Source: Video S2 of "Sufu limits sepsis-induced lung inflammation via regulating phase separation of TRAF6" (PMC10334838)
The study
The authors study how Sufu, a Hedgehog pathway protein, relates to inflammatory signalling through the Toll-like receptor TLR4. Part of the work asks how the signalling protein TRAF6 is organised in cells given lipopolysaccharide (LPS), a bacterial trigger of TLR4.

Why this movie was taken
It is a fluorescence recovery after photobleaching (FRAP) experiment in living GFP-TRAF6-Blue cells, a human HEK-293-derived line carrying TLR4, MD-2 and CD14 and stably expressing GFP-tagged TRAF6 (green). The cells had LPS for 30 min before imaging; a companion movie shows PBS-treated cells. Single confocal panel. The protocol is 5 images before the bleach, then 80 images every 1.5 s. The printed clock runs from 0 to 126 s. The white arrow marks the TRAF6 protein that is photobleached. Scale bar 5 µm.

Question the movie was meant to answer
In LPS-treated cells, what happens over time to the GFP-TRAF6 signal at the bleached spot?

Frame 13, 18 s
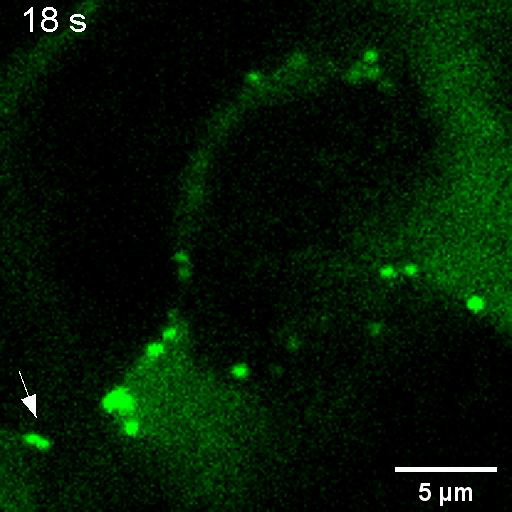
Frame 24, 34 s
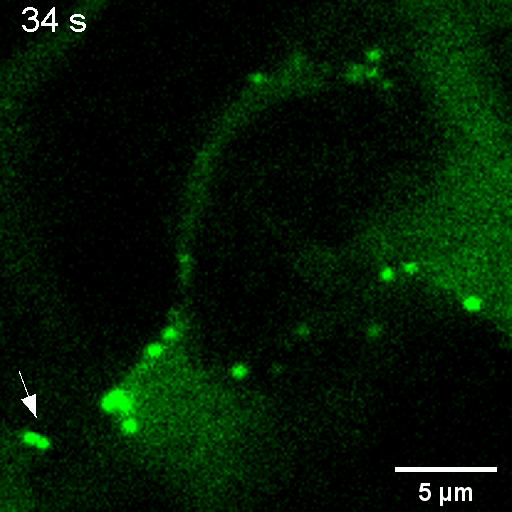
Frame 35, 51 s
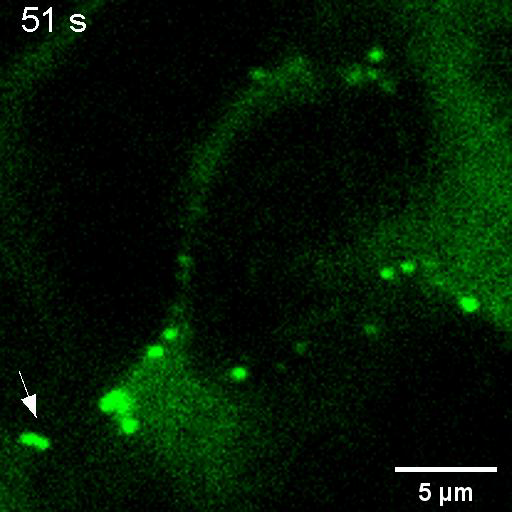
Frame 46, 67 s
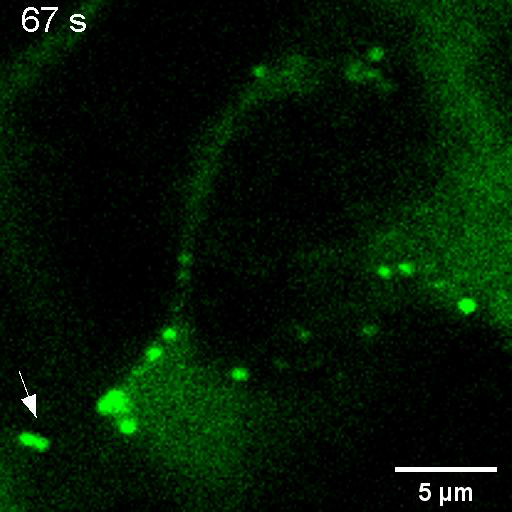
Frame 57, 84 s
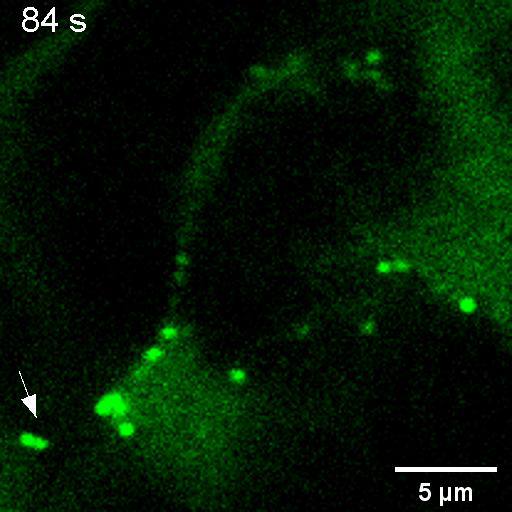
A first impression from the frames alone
TRAF6 exchanges in seconds inside a body that keeps an elongated two-lobed shape for two minutes. Frames: the target loses most of its signal just after frame 5. Both lobes reappear together by frames 8-13 and the signal is near its plateau by about frame 35. The body stays about 1.3-1.5 µm long without rounding up. Established: a micrometre-sized droplet of low viscosity should round up within seconds once its parts join. Inference: molecular turnover and shape relaxation are separated by at least tenfold. This fits an exchange-permeable scaffold (TRAF6 clients on ubiquitin or p62, for example), a gel, or two tethered bodies better than a simple fluid. Parallel refilling of the lobes suggests that each reaches the outside pool directly rather than one feeding the other. Saturation prevents an exact mobile fraction.

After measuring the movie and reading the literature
Bleached two-lobed TRAF6 body refills without rounding
One bleached, two-lobed TRAF6 body regains fluorescence within tens of seconds and stays two-lobed for two minutes; whether it is one slow-rounding body or two small neighbouring dots cannot be settled at this resolution, though two dots is the simpler reading.

The decisive tests cannot be run on these files: nothing shows whether the two lobes are continuous, or whether they mix inside. What follows concerns one body in one movie.

After LPS, TRAF6 gathers into small bodies. The arrowed one loses most of its signal between frames 5 and 6 and returns to a plateau by about frame 29. Its halves refill in step. Its aspect ratio stays at 2.1-2.4, with a small significant decline, and its length at 1.3-1.45 µm; four other spots measure 1.2-1.4. Cytoplasm is steady. Saturation from frame 12 forbids a mobile fraction and shortens the apparent half-time, about 6-11 s. The paper's averaged LPS curve is slower.

Exchange is the likely source of the return. The Sufu-movie body returns little, which argues against dark-state GFP, but it is one body with unmatched bleaching that might have left the plane.

Rounding is expected only of a single body. Favouring two neighbouring dots: lobes are as wide as isolated dots, an averaged dip of 0.95 lies just beyond a uniform rod's, and one other pair stayed unfused. Against: a rod fits better in 70 of 85 frames; the dip's range touches its null; the lobes keep their spacing to 0.01-0.03 µm and turn together, unlike the wandering comparison pair; and both pairs in the fusion movies join. Refilling in step is neutral, because the whole body was bleached. I put two dots at about 50% and a joined, slow-rounding body at about 32%.

The fusion movies are a poor clock. Joined bodies round in about 18 and 34 frames: seconds by the printed 1 s per frame, minutes by the Figure 5F legend's 7.5 s. A tenfold gap between exchange and rounding is therefore not established. The persistent two-lobed shape with refilling occurs in 0 of 3 other FRAP movies.

The paper plots recovery and shows fusion (5E, 5F, S5E) but, in what I read, not this shape. The nearest opened paper, PMC10865109, already reports dynamic TRAF6 droplets, and a gel-like TRAF6 fragment with mobile partners. PMC7968931 shows mobile protein in non-round condensates; PMC5939046 finds p62 bodies spherical. What is left is one example whose cause is untested.

Verdict: the observation is real; the scaffold or gel reading is possible but not shown.

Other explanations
1. One joined body slow to round (viscous, gel-like, or an exchange-permeable scaffold; the first reader's preferred reading). About 32%. For: constant separation and turning as a unit; rod fits. Timing yardstick: S3 aspect ratio 1.95 (frame 19) to 1.1 (frame 37); S4 2.39 (frame 5) to 1.2 (frame 39). The printed clock makes that about 18 and 34 s; the Figure 5F legend says 7.5 s per frame, which would make it about 2 and 4 min. On the legend's timing, not rounding in 2 min is ordinary. Against: on the printed clock a smaller fused pair should have rounded (inference, length scaling).
2. Shape set by an outside structure (membrane, vesicle, filament). About 13%. For: S4's fused body elongates again, about 1.14 to 1.8. Against: no marker, untested.
3. Return mostly from dark-state GFP or display clipping. About 5%. Against: S6 returns little (0.18 to at most 0.27) and frames 6-11, nearly unsaturated, rise steadily. Limits: S6 is one body, in a fixed box, with unmatched bleach dose, and it could have left the plane; the paper's Sufu mean does sit near 52%. Fixed cells were not imaged.
4. p62/ubiquitin as scaffold: untested, no channel or perturbation.

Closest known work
Nearest, opened in passages: PMC10865109. TRAF6 droplets in cells fuse, divide and recover 20-60% in 5 min; purified TRAF6(50-350) recovers partly in 10 min and is called gel-like, while Ubc13, Uev1A and ubiquitin recover almost fully. Same: TRAF6 exchange, and slow scaffold with mobile partners. Differs: TRAF6 is the slow part there, and no persistent two-lobed body appears in the passages read.
PMC7968931 (opened in passages): non-round condensates with highly mobile protein; RNA-driven mesh, larger.
PMC5939046 (opened in passages): p62 bodies spherical, fusing, slow to recover; mildly against p62 holding a non-round shape.
PMC5340530 (opened in passages): TRAF6 recruited to p62 aggregates; no FRAP in the passages read.
Not opened: PMC13645380, PMC8580480 (FRAP exchange theory); PMC9355226 (TRIM bodies as droplets).
Left as new: only one example (1 body) of a full-length TRAF6 body refilling while staying two-lobed, with the cause untested.

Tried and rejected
Reference boxes for neighbours in a check were misplaced (sheet title offset) and discarded. The first fit script crashed. The per-frame valley test was inconclusive. The S5 target left its fixed box by the last frame (0.19); that point is not used. The frame-85 S5 and late S6 shape values come from near-background regions and are not used. Rejected: an exact mobile fraction (saturation); 'at least tenfold' as a firm number (clipped half-time, assumes one body); parallel refilling as evidence for separate lobes (not discriminating); matching Figure 5F panels to movie frames by computation (figure files not available to scripts).

